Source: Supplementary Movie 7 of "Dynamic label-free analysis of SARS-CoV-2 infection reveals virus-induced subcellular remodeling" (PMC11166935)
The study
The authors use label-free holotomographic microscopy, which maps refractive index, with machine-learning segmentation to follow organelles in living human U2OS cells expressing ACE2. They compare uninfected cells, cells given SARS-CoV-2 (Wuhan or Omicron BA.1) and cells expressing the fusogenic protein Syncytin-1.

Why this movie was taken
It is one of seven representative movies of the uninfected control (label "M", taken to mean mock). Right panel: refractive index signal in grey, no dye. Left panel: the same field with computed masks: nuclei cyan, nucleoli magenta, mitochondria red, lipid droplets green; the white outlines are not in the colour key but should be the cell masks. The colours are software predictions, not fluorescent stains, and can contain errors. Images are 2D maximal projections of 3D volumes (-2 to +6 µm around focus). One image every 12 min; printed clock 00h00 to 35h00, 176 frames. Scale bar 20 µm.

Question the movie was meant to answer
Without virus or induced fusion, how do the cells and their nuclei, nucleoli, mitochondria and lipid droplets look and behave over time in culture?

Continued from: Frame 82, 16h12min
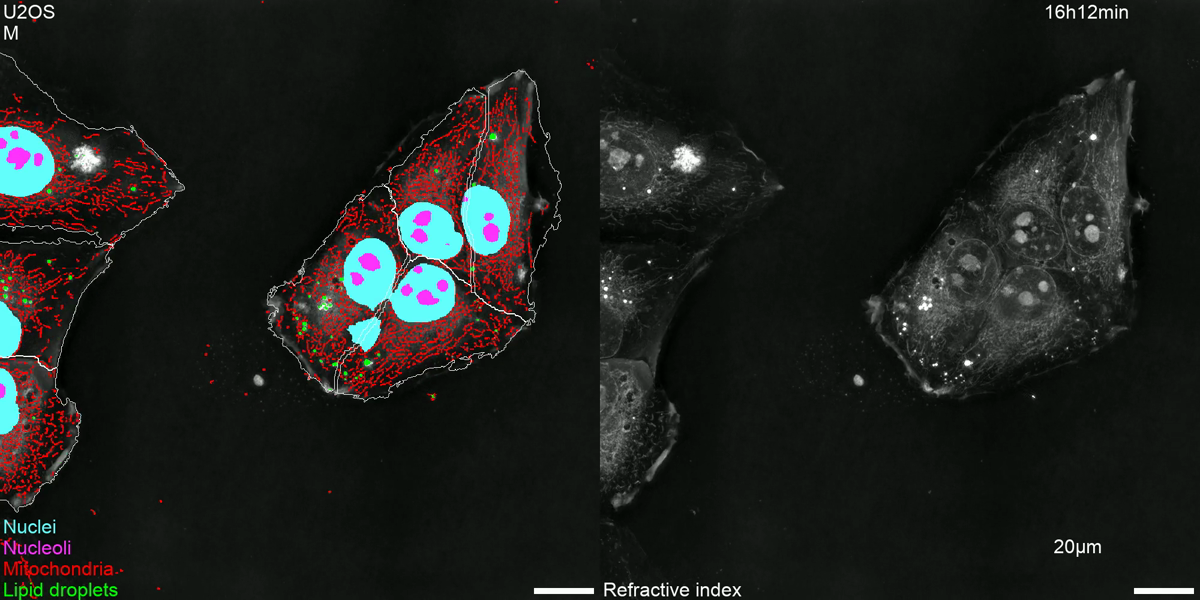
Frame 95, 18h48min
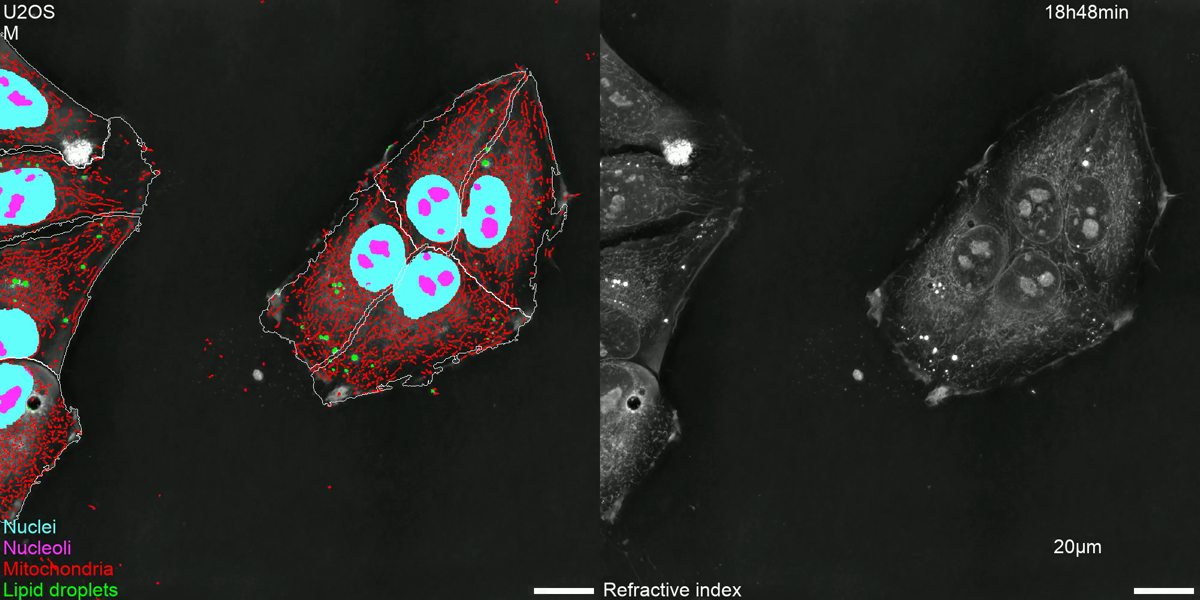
The upper neighbour divides into two cells. It is flat and nucleolated at 17h00, a rounded ball ringed by retraction fibres at 17h12, and by 17h36 two dense lobes beside a cleft. By 18h00 two flattening daughters each have a nucleolated nucleus. The lower daughter's nucleus then widens from about 15 to 20 µm, as expected when chromatin decondenses and import resumes. Mitochondria refill the spreading margins.

The refractile body is out of sight during rounding and reappears by 17h48 at the daughters' border. It probably stayed with the cell through division, but whether it was carried inside or stuck to the surface is not shown, and the outlines assign it inconsistently to the two daughters.

The cell below extends a mitochondria-filled arm as the dividing cell rounds, then meets the respreading daughter without fusing.

In the lowest neighbour, perinuclear vacuoles persist and one about 5 µm wide becomes prominent by 18h36; fusion or fluid uptake could enlarge it. The four-cell island broadens at its outer edge, still with four nucleolated interphase nuclei.

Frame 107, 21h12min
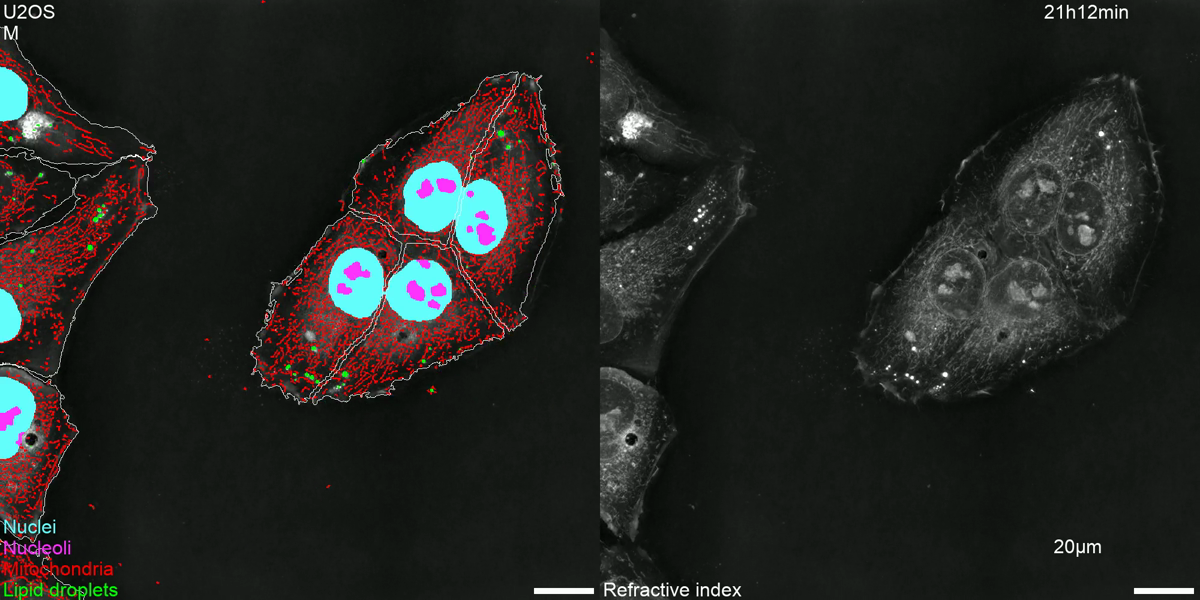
The lower-left daughter of the island probably engulfs a small dense particle lying on the bare substrate. It pushes a broad ruffled lamella out to it by 19h36 to 20h00. By 20h24 the particle is inside the outline, and by 20h48 it lies about 22 µm inward, where it then stays while the lamella loses its ruffles. Actin-driven capture followed by dynein transport along microtubules would fit, although retrograde actin flow could carry it over the cell's upper surface. Dark round vacuoles appear near the lower pair's nuclei, so these are not unique to the lowest neighbour. Four nucleolated nuclei persist; the extra one called at 20h24 is a segmentation error.

Among the neighbours, the post-mitotic sisters part as a gap opens between them. The outlines suggest that the lower sister withdraws while the cell below extends its arm to the upper sister's tip, with mitochondrial threads and droplets aligned along it, probably on microtubules. The refractile body goes with the upper sister, lying over its outline. A faint round bleb is visible beside it again by 21h12, which fits a remnant stuck to the cell better than one being digested inside.

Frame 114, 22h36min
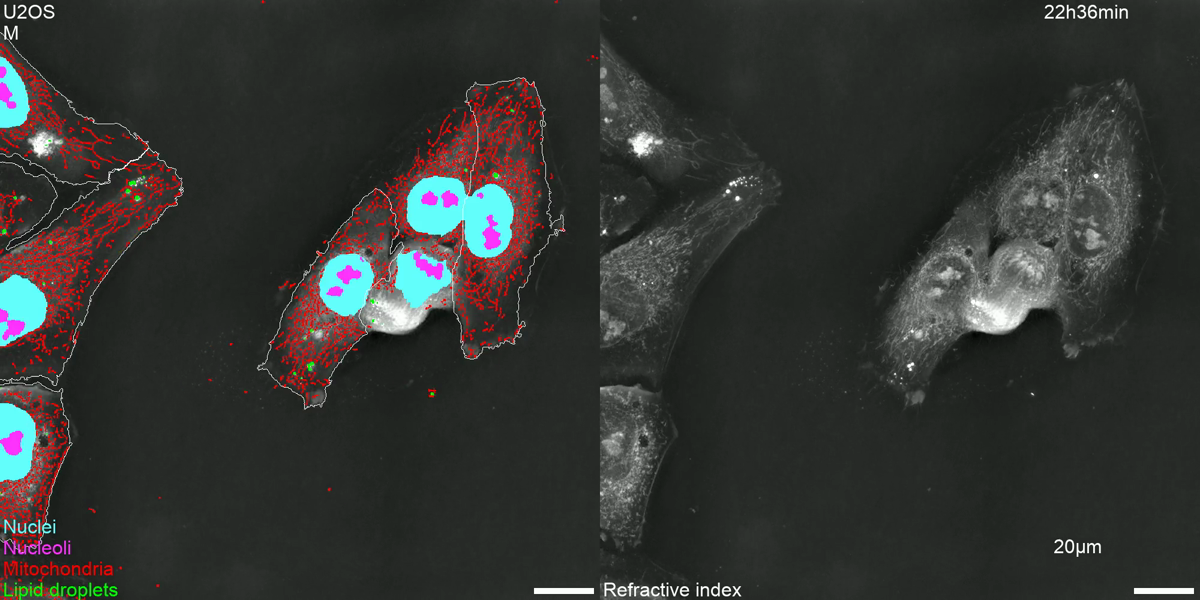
The island's lower-right daughter enters mitosis and divides, at least 15 h after its birth by the clock. Its nucleoli blur into a granular nucleus at 22h00 to 22h12 while its border with the outer daughter shifts, as expected when chromatin condenses. By 22h24 its broad lamella has collapsed into a dense body trailing a retraction strand, with an oblique dense bar, probably the metaphase plate, miscalled as a nucleolus. By 22h36 there are two lobes joined at a waist, each with its own dense bar, most likely separating chromosome sets and an early furrow. Cortical actomyosin contraction and adhesion release would drive the rounding, at the pace of the earlier divisions. The nucleus and nucleoli called there are therefore errors.

Its three relatives stay flat and in interphase, each with its own nucleolated nucleus. The lower-left daughter narrows, and a cleft opens between it and the uppermost daughter, probably as lost anchorage and pulling strain their contacts. The missing outlines are a segmentation lapse, not fusion.

Among the neighbours, the arm-bearing cell advances its tip about 9 µm, with lipid droplets gathering behind it and its nucleus following.

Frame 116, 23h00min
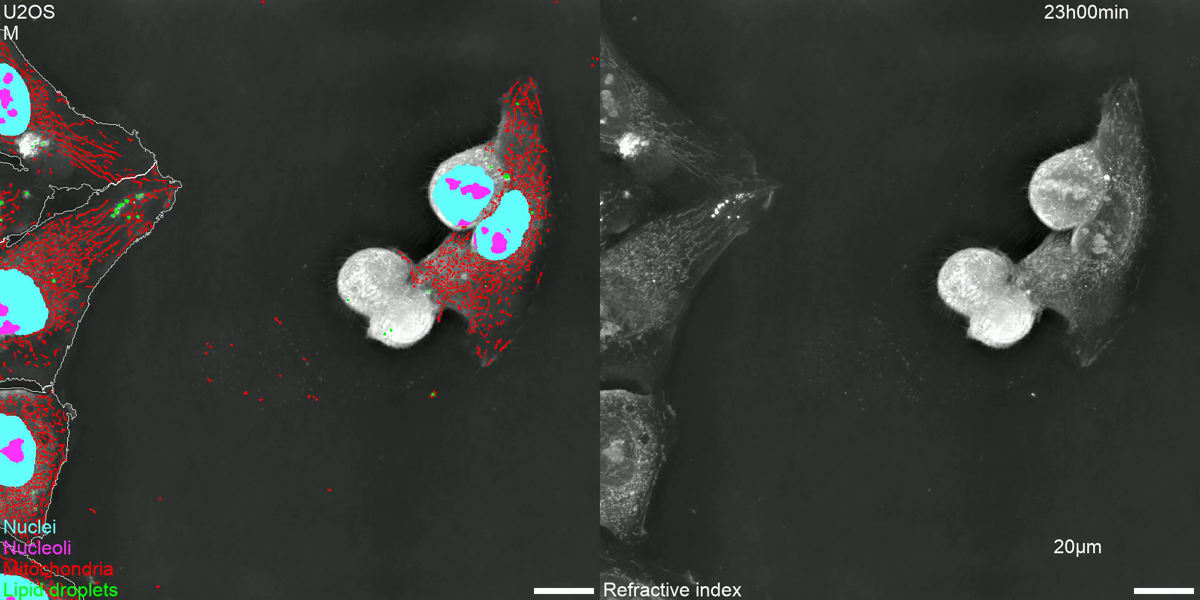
The lower-right daughter finishes dividing as mitotic entry sweeps on through the island. By 22h48 its two lobes have parted: one flattens at once into a mitochondria-rich patch against the outer daughter, and the other stays as a dense lump beside the lower-left cell. The lower-left daughter rounds by 22h48, its enlarged nucleus still visible, and the uppermost by 23h00, leaving only the outer daughter flat. Entry by three of the four within about half an hour suggests that these relatives kept similar cell-cycle timing since birth; in neuroblastoma lineages, cycle lengths are likewise correlated between sisters and even cousins (PMC7018508).

Of the two touching lower balls, one is about 25 µm across, the size of earlier mitotic mothers, and is most likely the lower-left cell; the other, about 21 µm, matches a newborn daughter of the lower-right cell. A dense band crosses the uppermost ball, also about 25 µm, probably a metaphase plate that the software miscalls as nucleoli. Fine retraction fibres surround the balls.

The outer daughter keeps its nucleolated nucleus. Nothing indicates fusion. In the neighbouring arm, lipid droplets line up along its axis, consistent with microtubule tracks.

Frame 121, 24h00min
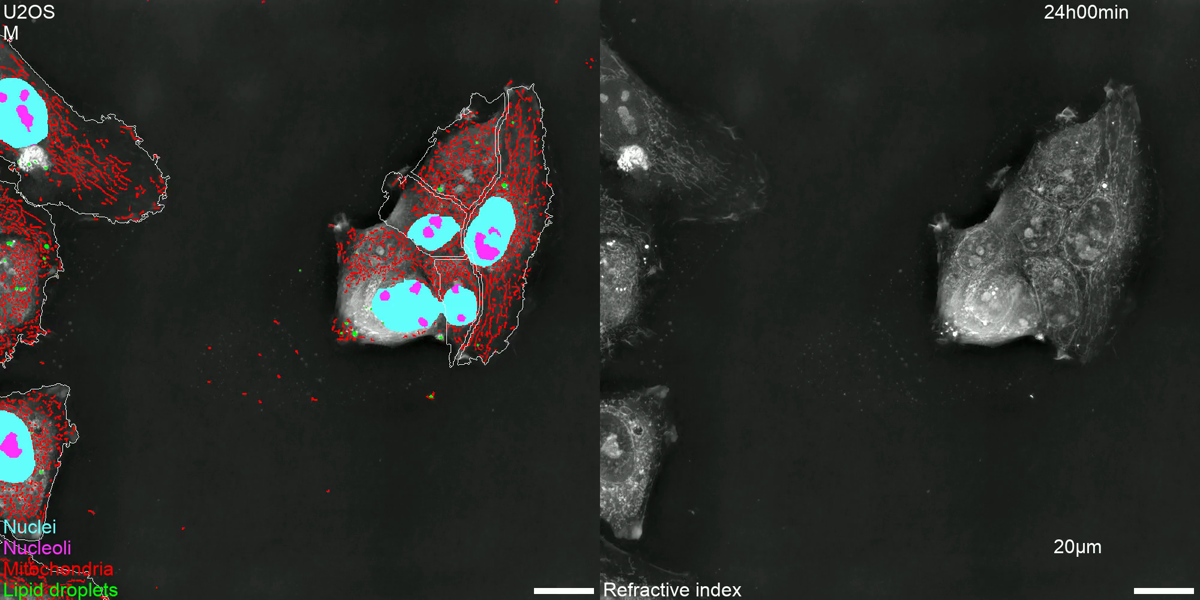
The island's uppermost cell completes mitosis: the dense band seen at 23h00 is replaced within 12 minutes by two touching balls, each with its own band. This strongly supports a metaphase plate splitting into two chromosome sets. By 23h36 both daughters have flattened, and by 23h48 each has a called nucleus with nucleoli, so nuclear import and rRNA synthesis have probably resumed.

The lower-left cell probably divides in the same step: its ball of about 25 µm gives way by 23h12 to one of about 20 µm beside a wide dense mass, where its second daughter would overlap the lower-right cell's remaining daughter. In the mitochondria-rich patch, a small, nucleolated nucleus is called by 23h36, as expected for the lower-right cell's other daughter. The broad nuclear mask in the thick body may merge nuclei and is no evidence of fusion. The outer daughter stays in interphase.

The arm-bearing neighbour thickens and retracts its arm by 23h12, is a ball at 23h24, then respreads, consistent with mitosis, although the division itself is hidden at the field's edge. As their contact is lost, the upper neighbour's pointed tip becomes a broad lamella, probably because tension is released.

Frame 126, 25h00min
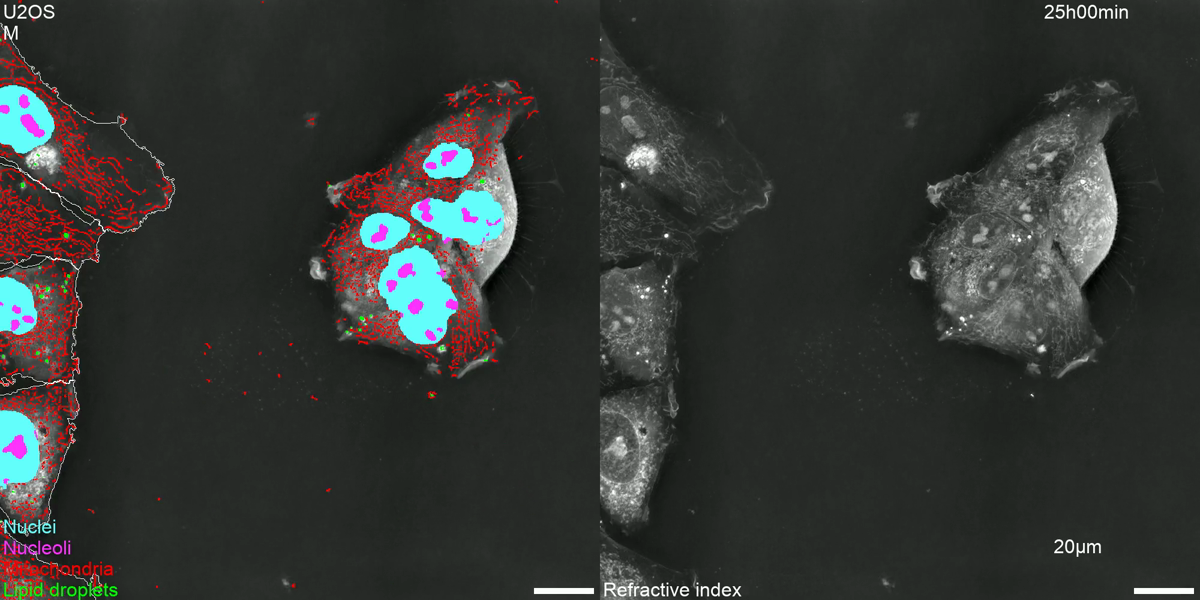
The island's three dividing cells have produced six daughters. As the thick lower cell body flattens, six small, nucleolated nuclei are distinguishable by 24h24 beside the outer daughter's larger one, which confirms that both lower cells divided. The broad nuclear mask had merged newborn nuclei and was not evidence of fusion. The new daughters spread with ruffled edges, probably actin-driven, and mitochondria fill their margins.

The outer daughter, still flat at 24h48, then retracts within 12 minutes into a dense, smooth-edged body trailing retraction fibres. At least 17 h after birth by the clock and 2 h after its relatives, it is most likely entering mitosis, though no chromosomes or division are yet clear. Its called nucleus is unreliable in such thick cytoplasm, and the missing outlines are a lapse.

Among the neighbours, a mitochondria-rich territory spreads into the space between the upper neighbour and the respreading cell. It is most likely the upper neighbour's own sister from the earlier division: that cell already lay there with its lipid droplets and had been kept back by the arm, and it advances once the arm is gone. The respreading cell now also touches the lowest neighbour while keeping a boundary.

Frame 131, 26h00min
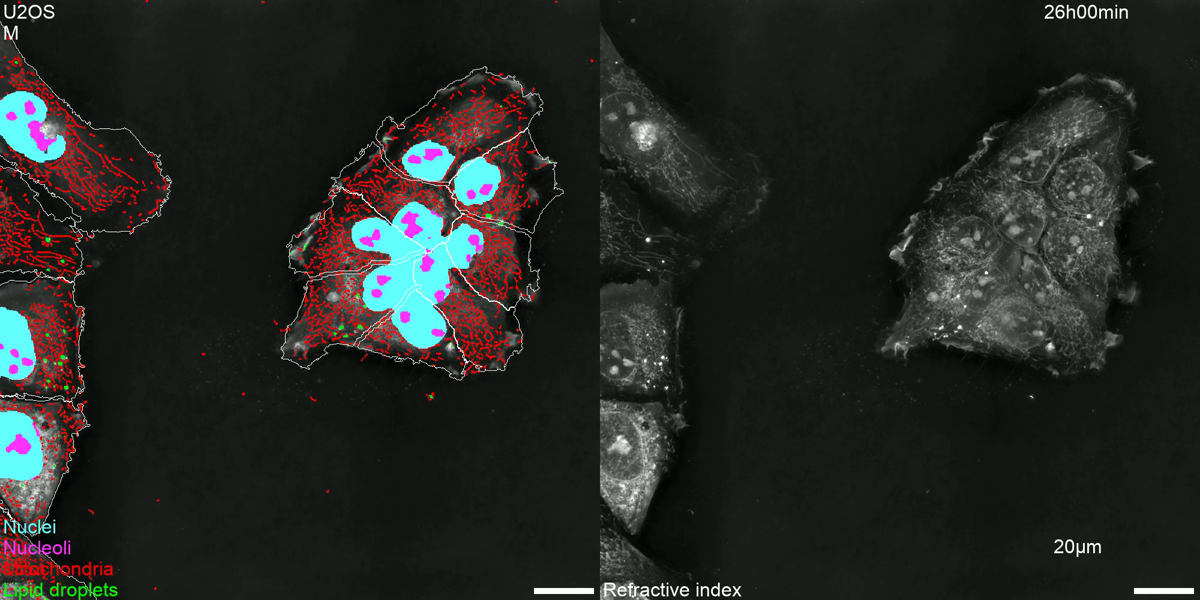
The outer daughter was in mitosis and now divides, completing a second round that takes the island from four cells to eight. At 25h12 it is a ball about 24 µm across with a dense bar, most likely the metaphase plate miscalled as a nucleolus. By 25h24 two smaller balls each carry a bar, so the chromosome sets separated and the cell furrowed within 12 minutes. The daughters lie along the axis of the mother's elongated retracting body, consistent with spindle guidance by shape or retraction fibres, known in other cells. They flatten quickly by 25h36, with mitochondria detectable again, and both have nucleolated nuclei by 26h00.

The other six cells spread in early G1, their ruffled margins broadening the island. Eight nuclei and visible borders are accounted for by division; the joined nuclear masks reflect crowding, not fusion.

In the upper neighbour, the refractile body shifts against or over the nucleus, where part of it is miscalled as nucleolus; projection cannot show whether it presses on the nucleus.

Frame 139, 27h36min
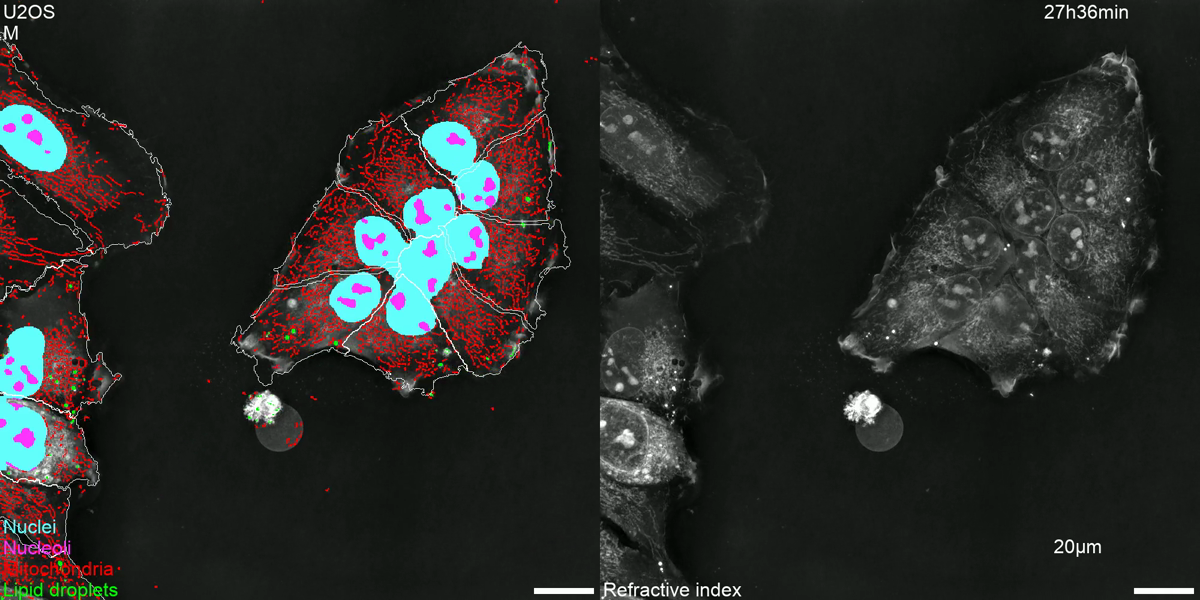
The upper neighbour loses its refractile body within 12 minutes, and by 26h12 a dense, blebbed body lies about 85 µm away beside the island. It is probably the same dead-cell remnant, because the timing and the bleb match. It has moved about another 40 µm by 26h24 and then stays put near the island. Such jumps suggest it was loosely held on the cell's surface, detached and drifted through the medium before settling. Expulsion from inside is possible but unsupported, and a different remnant cannot be excluded. The neighbour's nucleus is oval at once, so the notch was probably optical overlap.

The lower-left daughter extends its corner about 17 µm by 26h36, then mitochondria fill the lamella and its nucleus moves outward. It has not visibly engulfed the body below it. The island spreads in G1, its eight nucleolated nuclei separating more clearly, without fusion. Its lower margin bows inward between anchored corners, consistent with actomyosin tension.

The lowest neighbour retracts its tip and thickens; its intact nucleus and nucleolus leave mitotic entry unproven.

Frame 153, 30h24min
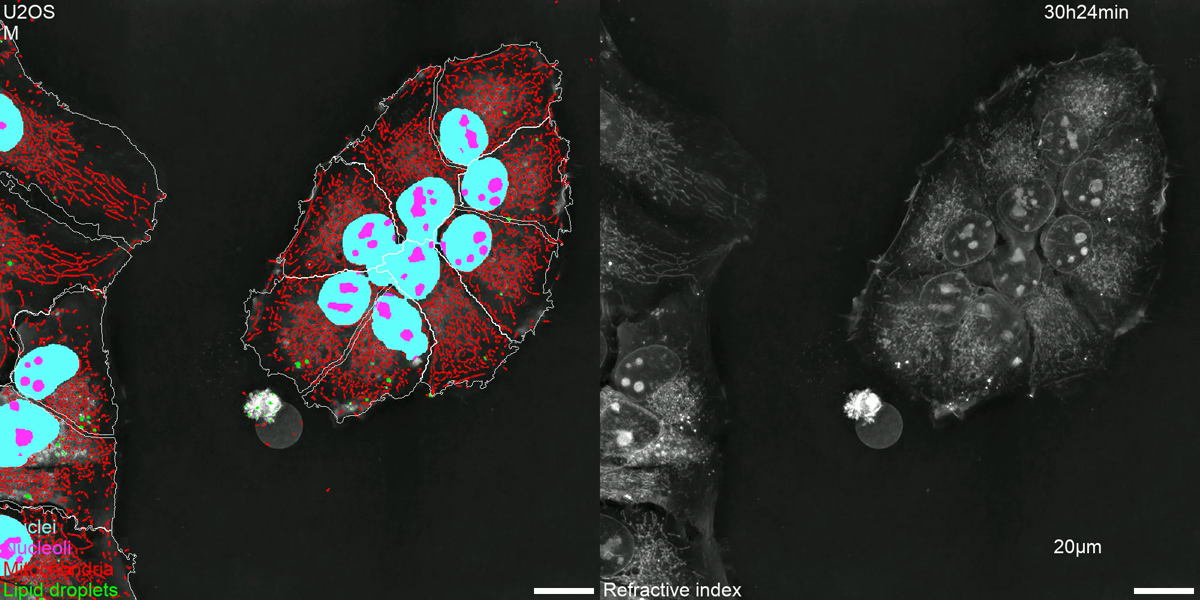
The daughters' island shifts from a tension-shaped to a protrusion-shaped margin. Its lower edge bowed inward between anchored corners; a thin lamella starts filling this bay by 28h36, and by 30h24 the edge bulges outward, about 20 µm beyond its former arch. Actin-driven spreading, aided by new adhesions, probably overcame actomyosin pull there. Mitochondria follow into the new cytoplasm, while the pointed corners blunt and the apex broadens. The eight interphase nuclei keep their compact nucleoli and cell borders, without fusion. The new edge nears the dead-cell remnant without visibly taking it up.

The lowest neighbour respreads with its nucleus and nucleolus intact, so its earlier thickening was a transient contraction, not mitotic entry. The vacuole-bearing cell above it also spreads, and its nucleus turns obliquely; its dark vacuoles become hard to see, whether shrunken or out of view.

The upper neighbour's nucleus moves over 10 µm away from its nearly stationary lamella. Long mitochondrial threads still extend toward that edge, consistent with microtubule tracks.

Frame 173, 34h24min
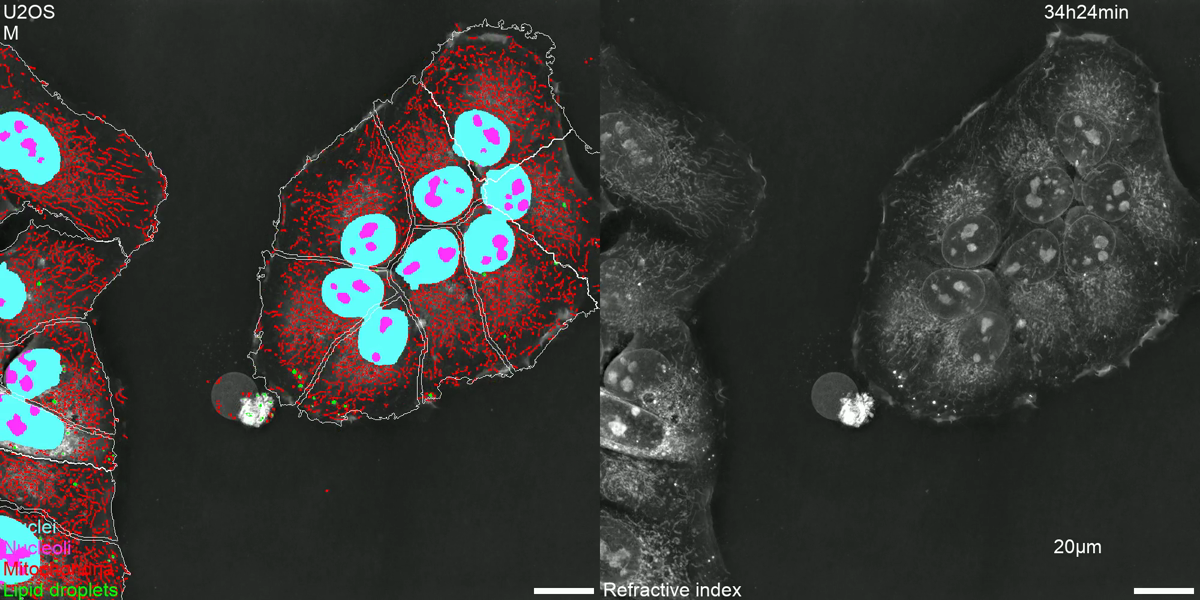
The eight daughters keep spreading through G1, now mainly outward at the apex and on the side away from their neighbours. At the border of two outer daughters, a ruffled corner sharpens by 31h48 to 32h24; the outer margin then advances about 10 µm to the field's edge. The apex is pointed at 33h00 but carries a broad lamella by 34h24. Mitochondria follow, consistent with actin protrusion leading and microtubule transport supplying the new cytoplasm. Inside, the central nucleus elongates and tilts, while an adjacent nucleus's long nucleolus takes on a two-lobed shape with small nucleoli still beside it, so coalescence there is partial at most. Eight nuclei and eight territories are now outlined, so division without fusion still holds.

The lower corner meets the dead-cell remnant, whose bleb swings round to the far side by 32h36 while the dense body stays outside, suggesting weak tethering rather than uptake.

The upper neighbour's nucleus returns roughly 10 µm toward its lamella, so its earlier retreat was transient. The cell below it pulls back its free edge from 33h36, is a dense, concave-sided body at 34h00 and respreads by 34h12 to 34h24. Its called nucleus and immediate respreading make this a passing actomyosin contraction rather than mitosis, and it leaves a cleft between the two cells.

